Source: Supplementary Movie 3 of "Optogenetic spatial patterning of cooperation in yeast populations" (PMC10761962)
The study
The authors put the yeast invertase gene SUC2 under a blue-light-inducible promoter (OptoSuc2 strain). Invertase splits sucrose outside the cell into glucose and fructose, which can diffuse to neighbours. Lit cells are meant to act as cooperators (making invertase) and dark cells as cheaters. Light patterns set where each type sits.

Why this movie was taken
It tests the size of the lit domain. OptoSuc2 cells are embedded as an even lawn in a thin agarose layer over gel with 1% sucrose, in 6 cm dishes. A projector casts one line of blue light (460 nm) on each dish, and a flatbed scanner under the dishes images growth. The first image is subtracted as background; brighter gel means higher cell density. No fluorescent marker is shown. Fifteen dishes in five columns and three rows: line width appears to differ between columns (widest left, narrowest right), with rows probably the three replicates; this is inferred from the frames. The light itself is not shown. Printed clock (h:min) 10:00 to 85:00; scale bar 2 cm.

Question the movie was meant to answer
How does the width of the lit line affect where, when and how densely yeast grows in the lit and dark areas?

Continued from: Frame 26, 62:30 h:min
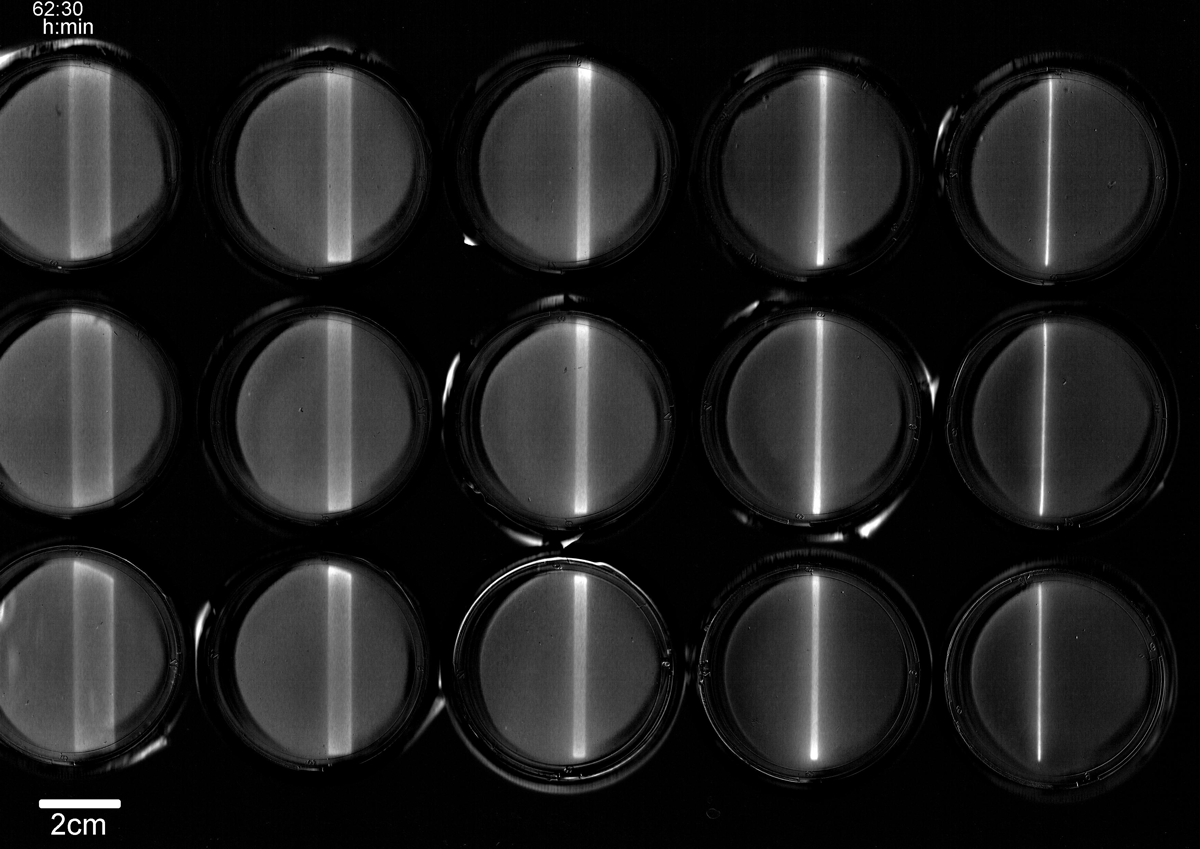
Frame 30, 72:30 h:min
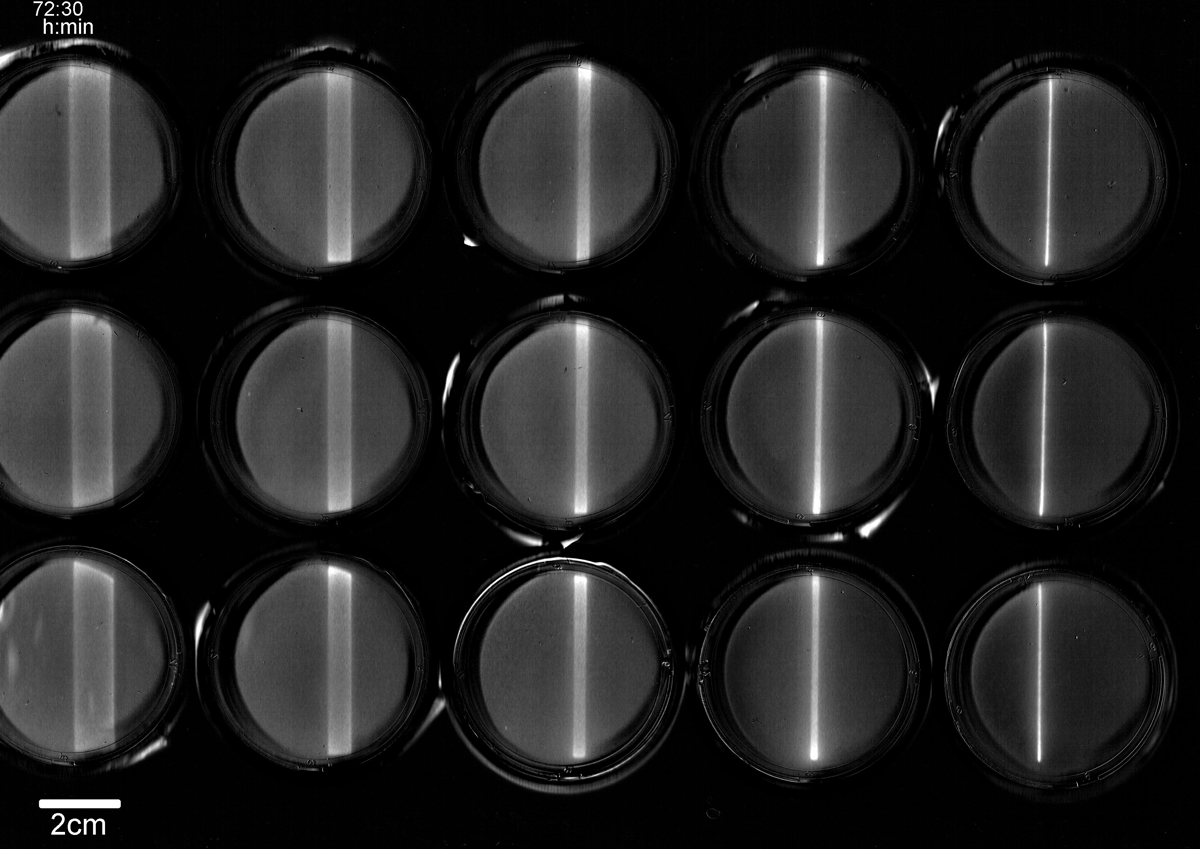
Growth is slowing at every width, and the largest proportional gains are among cheaters beside the narrow lines. In the fourth column the remote lawn thickens by about 5-20%, most convincingly in the bottom dish, while its stripe barely changes. The fifth column's stripes gain about 5-7%, so their late rise is slowing too.

Stripe and flank are probably held back by different things. Packed producers may be limited by crowding or another nutrient, whereas the sparse lawn is limited by how fast so few producers can hydrolyse sucrose and how far the hexose spreads. Native SUC2 is repressed by glucose; a light-driven promoter should largely bypass that, so a full stripe could keep supplying sugar, although its enzyme output is not measured here.

The third column changes little. In the widest bands, lit interior cells keep creeping upward, by about 5-8%, while the lawn a millimetre or two outside gains less; the second column's bands gain a few percent. This late growth is stronger in the lit zone, so drying or scanner drift affecting the whole dish is an unlikely cause. Lit cells may be hydrolysing the last sucrose or using slower carbon such as ethanol, but neither is reported here. Contrast between lit and dark cells still falls as width increases, which suggests a lasting difference in how growth was shared, rather than only a delay.

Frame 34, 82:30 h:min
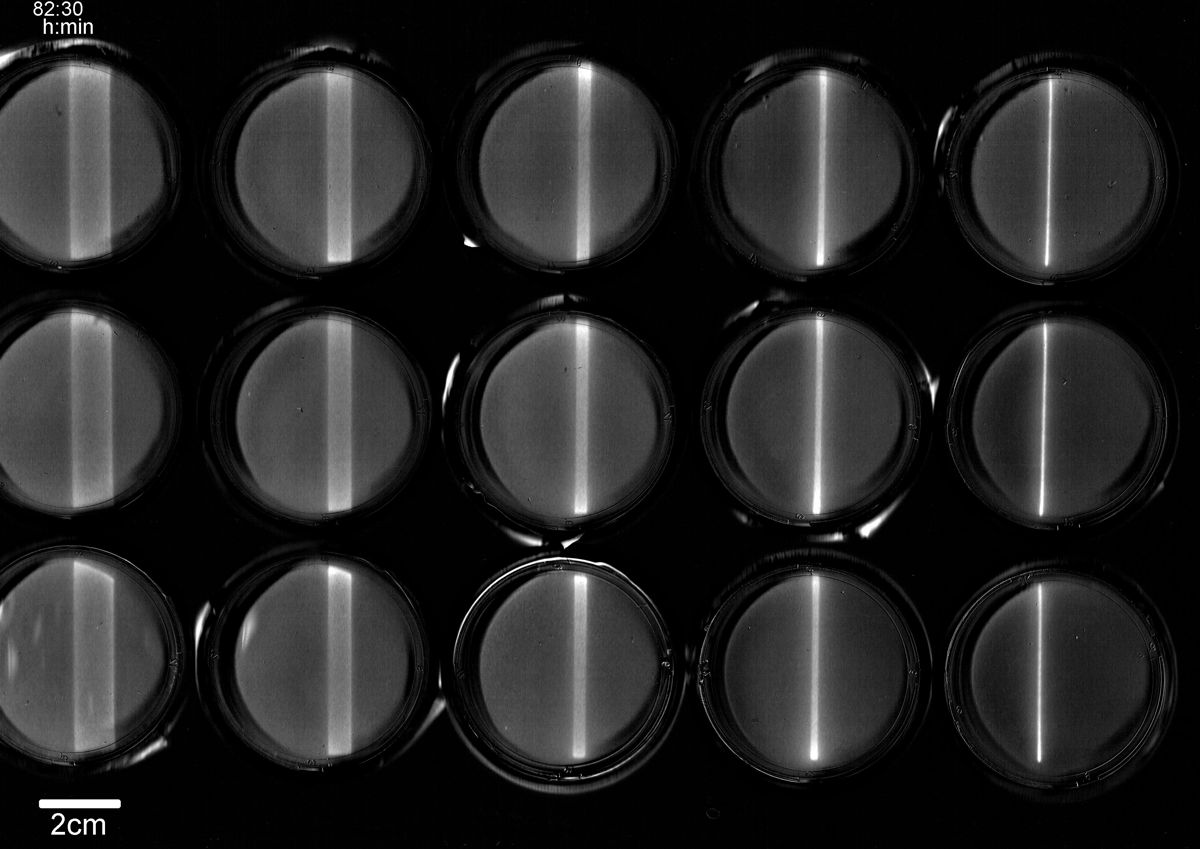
The yeast is close to a standstill, with small residual gains where resources seem to last. Over these 10 h the third and fourth columns' producers stay within about 1%, which shows how little the scanner itself varies. Against that, the fifth column's stripes still gain about 3-4%, lit cells in the two widest bands gain about the same, and the fourth column's remote lawn thickens by up to 10%. The streaky patch brightening near the wall of the bottom second-column dish is probably gel lifting or condensation rather than cheater growth.

The fifth column's lawn remains the sparsest although its stripes are dense, and it gains only slightly. This limits my suggestion at 72:30 that a full stripe could keep feeding its neighbours: invertase is a stable enzyme, but crowded, starving producers may make little more, or their hexose may be eaten close to the stripe. Sucrose could also have been drawn down by diffusion into the stripe. Without sugar measurements these cannot be separated.

The lasting outcome is a trade-off: many producers start early and raise the whole dish, leaving less contrast with cheaters, whereas few start late but end locally dense beside poorly fed cheaters.

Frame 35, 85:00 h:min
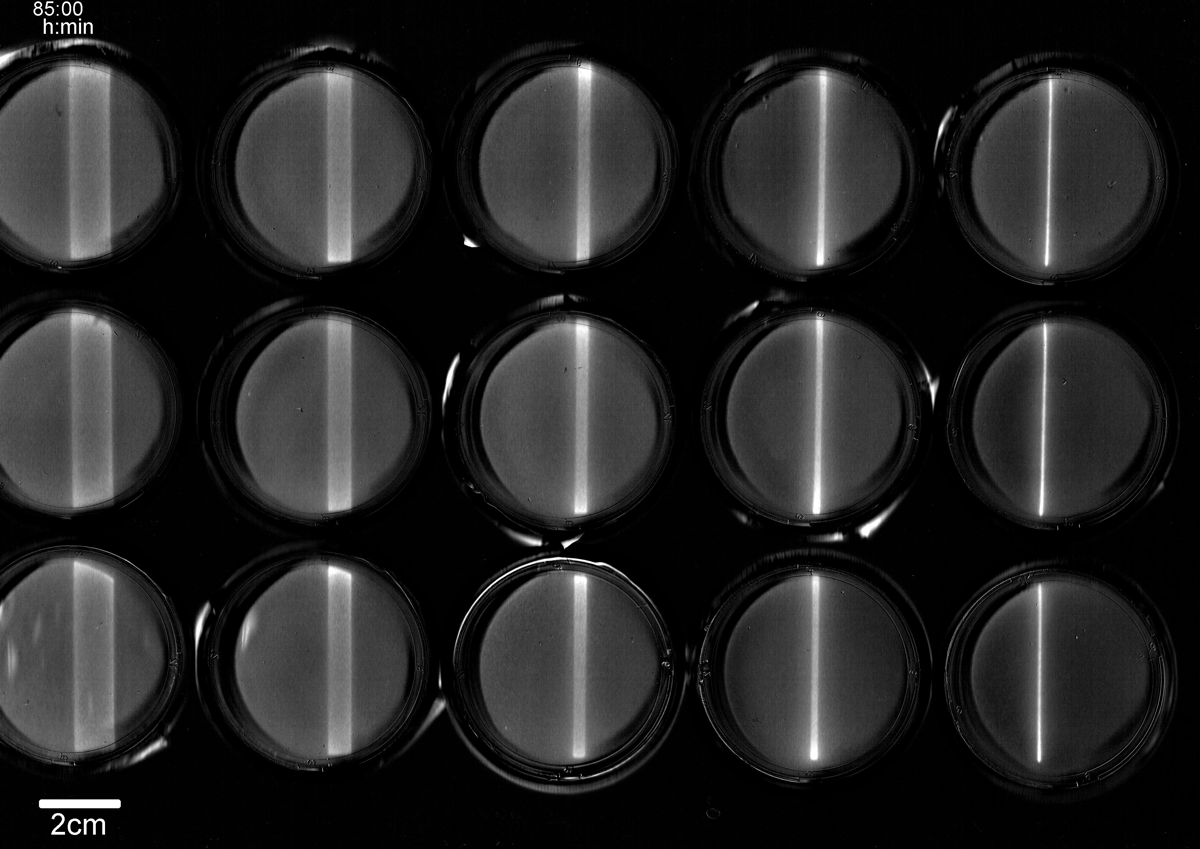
The yeast has all but stopped: over these last 2.5 h neither producers nor cheaters change density visibly at any line width. Very slow growth, such as in the sparse lawns of the narrowest-line dishes, could still be hidden in so short a window.

The final pattern shows how far the sugar was shared. Beside the fourth-column stripes, cheaters are densest next to the producers and thin out over about a centimetre. Beside the narrowest stripes, enrichment fades within about 5-6 mm, and the rest of the lawn is sparse, with no further decline away from the stripe. Lawn that far out probably grew partly without the stripe, on weak dark SUC2 expression or traces of usable carbon, although hexose could also have crossed the dish in 85 h. A similar light-driven SUC2 strain grew in dark liquid sucrose medium only after a very long lag, yet showed no discernible growth on dark plates in 7 days (PMC8386412), so leakiness is possible but not assured. A dish never lit, or a suc2 deletion lawn, would separate these.

Width therefore set the timing of growth and the cheaters' share, while the lit boundary still marks where cells are densest.

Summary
OptoSuc2 yeast makes invertase where it is lit. The enzyme splits sucrose outside the cell, so producers feed themselves and, through diffusing glucose and fructose, the dark cheaters. Embedded cells stay in place, so density maps growth.

At 10 h, only the two widest producer bands (about 1 cm and 6 mm) had clearly begun to grow. The third column (about 4 mm) followed by 12:30, the fourth (2.5-3 mm) at about 15 h, and the narrowest (about 1 mm) became clear in all replicates only by 32:30. This order fits self-reinforcing growth, with small groups losing most of their sugar at first.

In the widest bands the middle led until about 17:30, then nearly stopped, and denser rims formed from 22:30. Cheater growth spread outward from these bands at about 1-1.6 mm per hour and had largely filled their roomier flanks by 42:30. Narrow stripes reached half their final signal only at 41-44 h, yet ended densest. By 82:30-85:00 only gains of a few percent remained. Sugar sharing is inferred, since neither enzyme nor sugar was measured.

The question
The movie answers clearly for pattern and timing, but only partly for cause. Wider lines start producers earlier (10:00, 22:30) and raise denser cheater lawns (42:30, 85:00). Narrower lines start later but finish with denser producers, sparser remote cheaters and stronger lit-dark contrast (72:30, 85:00). From widest to narrowest, the final signal at the line's centre rises about twofold, while the signal averaged over the whole dish falls by roughly a third. The third and fourth columns fall between, and all three replicates agree.

Width also changes producer number, total light and perhaps delivered intensity, so sugar loss is not isolated as the cause of delay. Brightness is uncalibrated, and no unlit dish shows growth without producers.

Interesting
1. Margins of the widest bands switch from sparser than the middle (15:00) to denser (22:30 to 85:00), while lawn a few millimetres outside ends sparser than lawn farther out. They probably reflect a change from sugar loss to competition for sucrose or another nutrient; a similar ring around lit spots was explained that way (PMC8386412). Fairly confident of the switch, less of the cause; light-edge effects remain possible. Test: map the beam, measure sugars across the band, and vary sucrose and nitrogen separately.

2. Narrowest-line replicates start in order, top first and bottom last (22:30-42:30), then nearly converge by 62:30-72:30. This could mean growth lies near a threshold producer density, where small differences shift timing but not the endpoint. The top dish's remote lawn is also denser, hinting at a dish-wide difference in seeding or light. Moderately sure of the order, unsure of the cause. Test: vary seeding density and light dose, and shuffle dish positions.

3. Beside the narrowest stripes, enrichment fades within about 5-6 mm and the rest of the lawn stays sparse although the stripes are dense (85:00). Packed producers may export little sugar, near neighbours may eat it, or the stripe may drain sucrose from the flanks. Speculative. Test: assay invertase and sugars late, add sucrose, and include unlit and suc2-deletion lawns.

